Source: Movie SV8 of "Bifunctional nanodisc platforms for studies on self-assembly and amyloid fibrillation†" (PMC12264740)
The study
The authors ask how lipid nanodiscs affect the assembly of human amylin (hIAPP), a 37-residue peptide that forms amyloid fibrils in type-2 diabetes. The nanodiscs are small DMPC:DMPG (4:1) bilayer patches, about 10 nm across, held by either a polymer belt (PMA) or a peptide belt (4F). The system is cell-free.

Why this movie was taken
It appears to belong to a set in which freshly prepared hIAPP monomer is added to nanodiscs already deposited on mica and imaged by high-speed atomic force microscopy. There is no fluorescent label; the colour scale should show surface height, with brighter meaning higher. Single panel; printed clock from 0.00 to 1788.00 s (about 30 min); scale bar 50 nm. The file repeats frames: about 477 of 2390 are distinct. Unsure: the belt type (PMA or 4F), the hIAPP concentration (the set spans 200 nM to 5 µM), and whether peptide was added before or during the recording.

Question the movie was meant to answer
Do the nanodiscs, the spaces between them, or the peptide on the surface change over time in the presence of hIAPP, and if so how?

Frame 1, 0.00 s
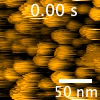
The system is a cell-free model of amylin meeting membrane: DMPC:DMPG bilayer patches, each rimmed by a polymer or peptide belt, resting on mica. hIAPP is positively charged and largely disordered in solution. In other work it binds anionic lipids such as DMPG through its N-terminal part, often becoming partly helical, and crowding there can either speed β-sheet nucleation or hold the peptide in states that do not form fibrils. The experiment asks which way these small bilayers push it, and whether peptide binding alters the discs or the mica between them.

At the start, discs crowd the surface as separate rounded mounds, with low mica showing between them. Most measure roughly 18–30 nm, larger than the nominal 10 nm; tip broadening and trailing along the scan lines probably explain part of this, and touching or merged discs may explain the rest. Several discs already abut, a tall cluster has lost clear boundaries between its members, and one broad, flatter patch probably represents lipid fused or spread on the mica. Lower, fainter mounds could be smaller discs or peptide assemblies; height alone cannot separate them. No elongated fibril is visible, so any hIAPP present is monomeric, too small or mobile to resolve, or bound to the discs.

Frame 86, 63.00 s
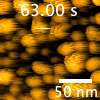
The discs form a layer whose members hold their places, and much of the early disorder belongs to the scan rather than to them. Discs keep the same neighbours from 0 to 3 s and again from 15 to 27 s, although they smear along the scan and the whole arrangement jumps by about 70 nm between 24 and 27 s, which is travel of the scanned area. The stretches between these, including the strongly distorted scans at 6–12 s, cannot be linked, so I do not read them as peptide remodelling. From about 30 s one arrangement can be followed to 63 s, so its discs are probably held to the mica firmly enough to resist the tip.

With the smearing reduced, the population is clearly mixed. Low mounds about 13 nm wide fit single nanodiscs, although peptide oligomers remain possible, while taller ones of 20–35 nm are probably fused or clustered discs. Some of the largest have ragged tops, suggesting soft or loosely held material. Two small mounds persist in an otherwise open gap, which does not fill over about 20 s. No fibril is visible, so hIAPP has not yet produced a detectable elongated assembly here.

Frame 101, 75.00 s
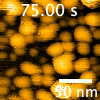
The disc layer comes through a brief disturbance almost intact, which shows that its members are anchored to the mica. For about ten seconds the height signal saturates and the discs cannot be followed. When they return, the same neighbours reappear in the same arrangement, including the two small mounds in the open gap, all displaced together by about 17 nm. Such a shared shift means the scanned area moved, not that discs migrated.

The interruption is probably hIAPP being injected into the liquid: three companion movies of this set each lose the signal in the same way within their first 75 s, and in one of them small mounds fill the bare surface within about half a minute of it. Tip retraction or lost feedback would look the same. If it was injection, the earlier frames are a peptide-free baseline, and my earlier remarks on the lack of fibrils say nothing about hIAPP.

Discs now have cleaner outlines, and the largest has lost its ragged top, probably because the tip tracks better. Some tall discs read higher, but peptide binding cannot be separated from a changed height reference. The gap stays open and no fibril is visible.

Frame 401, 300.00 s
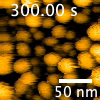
The nanodisc layer mostly keeps its architecture while the scanned area slides about 90 nm across it, so features entering or leaving view are not assembly or dissolution. The largest disc keeps its right-hand neighbours, and even the two faint mounds beyond them are still in place, so intact discs probably stay pinned to the mica. The open gap with its small mounds left the field without visibly filling.

One disc in this group really loses material. Followed in place, it sinks gradually between about 150 and 225 s and then stays low to 300 s, ending with a footprint about 30% smaller, while the disc two places below it keeps its height. The slow, lasting course fits lipid leaving or spreading from a weakly held disc, perhaps helped by repeated tip passes; hIAPP-driven lipid loss is possible, but that only one disc does this argues against a general peptide effect. Raggedness is a poorer guide: this disc was already ragged at 63 s, and the largest disc is ragged again by about 105 s without sinking below its height at 42–60 s, so its smooth outline at 75 s was not lasting.

A curved ridge is a chain of touching mounds, not a fibril. If hIAPP is present, it has built no visible fibril here.

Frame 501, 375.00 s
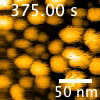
The nanodiscs stay pinned through this interval, with no convincing sign of fusion, dissolution or peptide-driven remodelling. From 300 to 363 s they only shift together by small amounts. The slanted discs near 363 s are probably distorted by movement of the scan area, since the same discs are rounded again at 375 s. By then the whole group has moved about 42 nm, while the close pair, the flattened disc below it and the three faint mounds keep their arrangement. Weakly raised material therefore stays attached too, whether it is small discs or peptide.

The broad, ragged mounds now in view are not new growth: several were already cut off at the edge at 300 s. Seen more fully, one is nearly 40 nm wide and another forms a roughly 45 nm ridge, probably fused or clustered discs with soft tops, though hIAPP-coated lipid would look similar. The short ridge is too broad and lumpy to call a fibril. The mica gap beside the close pair stays empty, so no peptide layer has visibly built up there.

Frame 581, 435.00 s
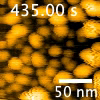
The nanodisc layer comes through a second disturbance unchanged, so the discs are held firmly enough to survive it and no peptide-driven remodelling is evident. Near 396 s the height signal saturates across part of one scan; in the next scan the same discs return with the same neighbours. They shift together throughout this interval, about 40 nm by 405 s and about 80 nm by 435 s, which again is travel of the scanned area. This loss is briefer and only partial, unlike the roughly ten-second one before 75 s, so it is more likely a feedback slip than a second addition; it shows that faults can mimic injection but does not rule out injection earlier.

The largest mounds stay ragged while smaller discs on the same scan lines look smooth. Their tops are probably soft, mobile lipid or loosely bound peptide, though the tip may also track tall objects poorly. The low mounds beside the ragged disc were already visible by 405 s, and the bare mica next to it stays open. The crowded discs below came into view with the shift, and none forms a fibril.

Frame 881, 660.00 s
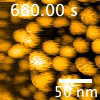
The nanodisc layer again holds its arrangement as the scanned area travels about 100 nm over it, so hIAPP, if present, has not visibly rearranged the discs in nearly four minutes. The ragged disc keeps its small attached partner, the smooth oval disc beside it and the second ragged disc below. The seam between ragged disc and partner blurs at 585 s but reappears at 624 s, which argues against fusion.

The mica gap beside this pair stays open from about 546 s. Its faint mounds persist without filling it, so no peptide layer is building up there. The taller discs bordering the gap came into view with the travel. A brief rise in overall height near 585 s is a shifted reference, not adsorption.

A short rod-like mound, roughly 35 nm long, passes through view near 546–585 s. It is probably merged discs; a short peptide assembly is possible, but it leaves before any elongation could be tested.

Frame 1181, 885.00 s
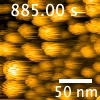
The nanodiscs remain pinned to the mica, while the scanned area slides another 80 nm or so across them. The slanted disc, the two tall discs beside it and the large ragged mound with its neighbour below keep their arrangement, so nothing here shows fusion, dissolution or fibril growth. The slanted disc looks cut along a scan line at 846 s but is whole again at 885 s. That fits a tip slip or briefly displaced soft lipid better than hIAPP-driven lipid loss.

The many low mounds came mostly into view with the travel; they could be single nanodiscs or peptide assemblies. The surface just beyond the two tall discs does look less bare at 885 s than at 846 s. A thin peptide or lipid deposit is possible, but discs trail more along the scan now, so poorer tip tracking is the likelier cause. The older gap keeps its faint mounds and some bare mica, which argues against a uniform peptide coating.

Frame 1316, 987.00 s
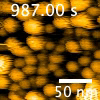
The nanodisc layer stays pinned and nearly unchanged while the scanned area moves roughly 25 nm, with one possible real remodelling event. The slanted disc is a broad oval until about 954 s, becomes notched along one side by 969 s, and by 987 s is narrower, with two lobes. Its neighbours stay rounded, so general distortion does not explain this well. It may be a merged pair losing or shifting lipid near the join, but a streak beside it at 987 s suggests the tip is pulling on it. hIAPP-driven lipid loss is possible, but nothing singles it out.

The hazier mica beyond the two tall discs clears by 900 s, and after brief haze at 918 s is dark again at 987 s, so it was probably poor tip tracking rather than a deposit. The low mounds are now distinct, mostly 15–18 nm wide and in the same arrangement, which favours single nanodiscs over growing peptide assemblies. No mound has lengthened into a fibril.

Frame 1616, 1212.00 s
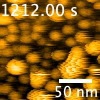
The nanodisc layer stays pinned for nearly four more minutes while the scanned area moves about 50 nm across it, and hIAPP, if present, has still built no visible fibril. The group of small, low mounds and the loose cluster of rounder discs keep their neighbours, without growing or merging, which further supports single nanodiscs.

My suggestion that the slanted disc was remodelled now looks weak: it is a broad oval again by 1062 s, so the notch was probably tip pull or a brief shift of soft lipid.

The large tapering body, about 40 by 50 nm, is not new, since part of it was already in view at 987 s. Its granular top and lumpy outline suggest fused or stacked discs, perhaps with bound peptide. The squared-off mound beside it had a different outline at 1173 s, so it is probably soft or poorly tracked.

The mica between the upper discs looks hazier by 1212 s, but this arrives within about 15 s near 1185–1200 s and the tops of nearby discs rise by about the same amount. That fits a shifted height reference better than peptide settling in the gaps.

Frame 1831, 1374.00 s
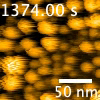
The nanodisc layer again keeps its members in place, so hIAPP, if present, has neither rearranged nor visibly consolidated them. The view appears replaced because the scanned area jumps between 1266 and 1290 s and again by 1320 s, ending about 70 nm from its 1212 s position. The low mounds provide the link: the same cluster, with the same spacing and neighbours, lies lower in the field at 1374 s, and no member has visibly grown, merged or lengthened.

One rounder disc between these mounds and the tapering body does lose material. It is streaked by the tip until 1218 s, then from 1224 s is lower and smaller beside unchanged neighbours, and does not recover before leaving view near 1290 s. So sudden a drop, straight after streaking, fits tip-stripped lipid better than peptide action, though hIAPP could have loosened the disc.

The tall ragged mound and the one beneath it, probably a pair met earlier, still meet at a visible seam, so touching has not led to fusion. The ragged top changes texture from look to look, which fits soft lipid or loosely bound peptide moved by the tip.

Haze vanishes and returns between 1284 and 1305 s as the scanned area jumps, then persists among the low mounds while gaps beside the tall discs stay dark. Such fast reversal points to the height reference, not a deposit. No fibril is visible.

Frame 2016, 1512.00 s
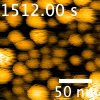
The nanodiscs remain pinned, and the gaps between them clear instead of filling, which argues against an hIAPP deposit building up on the mica. The haze among the low mounds persists through 1464 s, thins by about 1488 s and is largely gone at 1512 s. The first thinning leaves the mound tops unchanged as trailing edges sharpen, so better tip tracking probably explains it. The final clearing comes within about 10 s and lowers the mound tops by a similar step, so it is a drop in the height reference. The local thin deposit I left open earlier is therefore unlikely.

The low mounds keep their spacing while the scanned area moves about 18 nm, mostly after 1488 s, and none lengthens into a fibril. The touching pair's seam blurs at 1395 and 1464 s but is clear again at 1488 s, so those discs have not fused. One disc above them is ragged until 1464 s and then smooth, while the disc beside them becomes ragged by 1488 s, which suggests unstable tip contact. The tallest mound stays ragged even in the sharpest scan, keeping soft lipid or loosely bound peptide plausible there.

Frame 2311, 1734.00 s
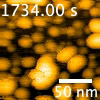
The discs stay pinned while the scanned area travels about 80 nm over them, roughly 35 nm of that after 1695 s, and hIAPP has still built no visible fibril. The low discs and their slightly taller neighbours cross the field in the same arrangement without merging. The disc that shrank near 1220 s is back in view and still small beside unchanged neighbours, so its loss was lasting. The elongated band now at the field's edge is not fibre growth: it matches the two tall touching mounds already present at 1512 s.

The very large body coming into full view, roughly 45 by 55 nm, was already partly visible at 1512 s and is the tapering one noted at 1212 s. Its grain has smoothed and its centre reads higher relative to the discs around it than at 1212 s; better tracking of tall material could do this, as could added lipid or peptide. A jagged seam now separates a side lobe from the main mass, which fits fused or stacked discs. Its jagged margin is shared by one of the two ovals beside it, so tip tracking contributes. Those ovals still meet at a clear boundary.

Haze returns between discs in the upper half while some lower gaps stay dark. A thin deposit is possible, but earlier haze cleared and disc tops rise as well.

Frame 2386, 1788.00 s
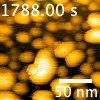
The nanodisc layer ends the recording as it began, pinned to the mica, with no visible fibril after about 30 minutes. In this last minute the low discs and the two touching ovals keep their neighbours, and the ovals' boundary stays clear while the scanned area wanders back and forth by up to about 10 nm.

The only restless part is the large body's side lobe. Its seam deepens into a ragged notch by 1770–1779 s, then becomes a speckled, shallower join at 1788 s. This fits soft lipid or loosely bound peptide shifting under the tip, not steady fusion or fission. Grainy, weakly raised material between the low pair, this body and the nearer oval also flickers, but was already there at 1734 s, so it is not clear new deposition.

Upper gaps remain hazy while several lower ones stay dark, again arguing against a uniform coating. If hIAPP is present, these discs may be holding it in non-fibrillar states, but a long lag, low concentration or missing peptide would look the same.

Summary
Amylin can bind anionic DMPG. In other work nanodiscs of mixed DMPC:DMPG delayed its fibril formation, less so as DMPG rose toward half (PMC5706959), so 4:1 discs might be expected to delay it. Here belted bilayer patches sit on mica. Apart from distorted early scans, discs keep their neighbours and stay pinned, even through signal losses near 63–75 s (probably the injection) and 396 s. Most apparent turnover is travel of the scanned area. Low mounds about 13–18 nm wide, probably single nanodiscs, coexist with taller, probably clustered or fused bodies. When the same patch returns (885 and 1374 s; 987 and 1512 s), almost every mound is present, with centres agreeing to about 1.5 nm.

Comparing those frames changes my reading of the slanted disc: it was probably two abutting discs. Real change is confined to a few objects. One disc sinks between 150 and 225 s, another shrinks abruptly near 1220 s and stays small, and tall bodies have restless surfaces. No fibril appears by 1788 s.

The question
The movie answers partly. The disc layer shows no convincing fusion or rearrangement; 885 and 1374 s show this best. Two discs lose part of their material while their neighbours do not, which looks local rather than general. Spaces between discs persist: haze comes and goes in steps that often shift disc tops too (1185–1200 s; 1506–1512 s), so it is mostly height reference and tip tracking. In two companion movies, by contrast, the bare surface fills after a similar signal loss, in about half a minute in one and over minutes in the other, so filling on that scale would probably have been seen here.

Whether hIAPP caused this stability is not answered. Injection time is inferred; dose and belt are unknown, the possible baseline before 63 s is short, and bound monomers or small oligomers could escape detection.

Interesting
1. Neighbouring discs touch without visibly fusing. The pair within the slanted body (885, 1374 s) and two ovals (1734–1788 s) keep boundaries, though the first pair's seam sometimes blurs. Belts may block lipid merging, or mica may immobilise the discs. Moderately sure; test with lipid-mixing FRET in solution, with and without hIAPP.

2. Single discs lose material while neighbours stay intact: one slowly (150–225 s), one within about 6 s just after tip streaking (1218–1224 s), each ending with a footprint roughly 30% smaller. The loss is fairly sure, its cause open: a weak belt, tip force, or hIAPP. Vary tip force and compare peptide-free discs.

3. Discs containing anionic lipid stay anchored to negatively charged mica. They were already held before the likely injection, so the belt or cations are likelier anchors than bridging hIAPP. Anchoring is fairly certain, its cause a guess; vary salt and belt, and check whether anchored discs handle hIAPP as free discs do, using thioflavin T in solution.

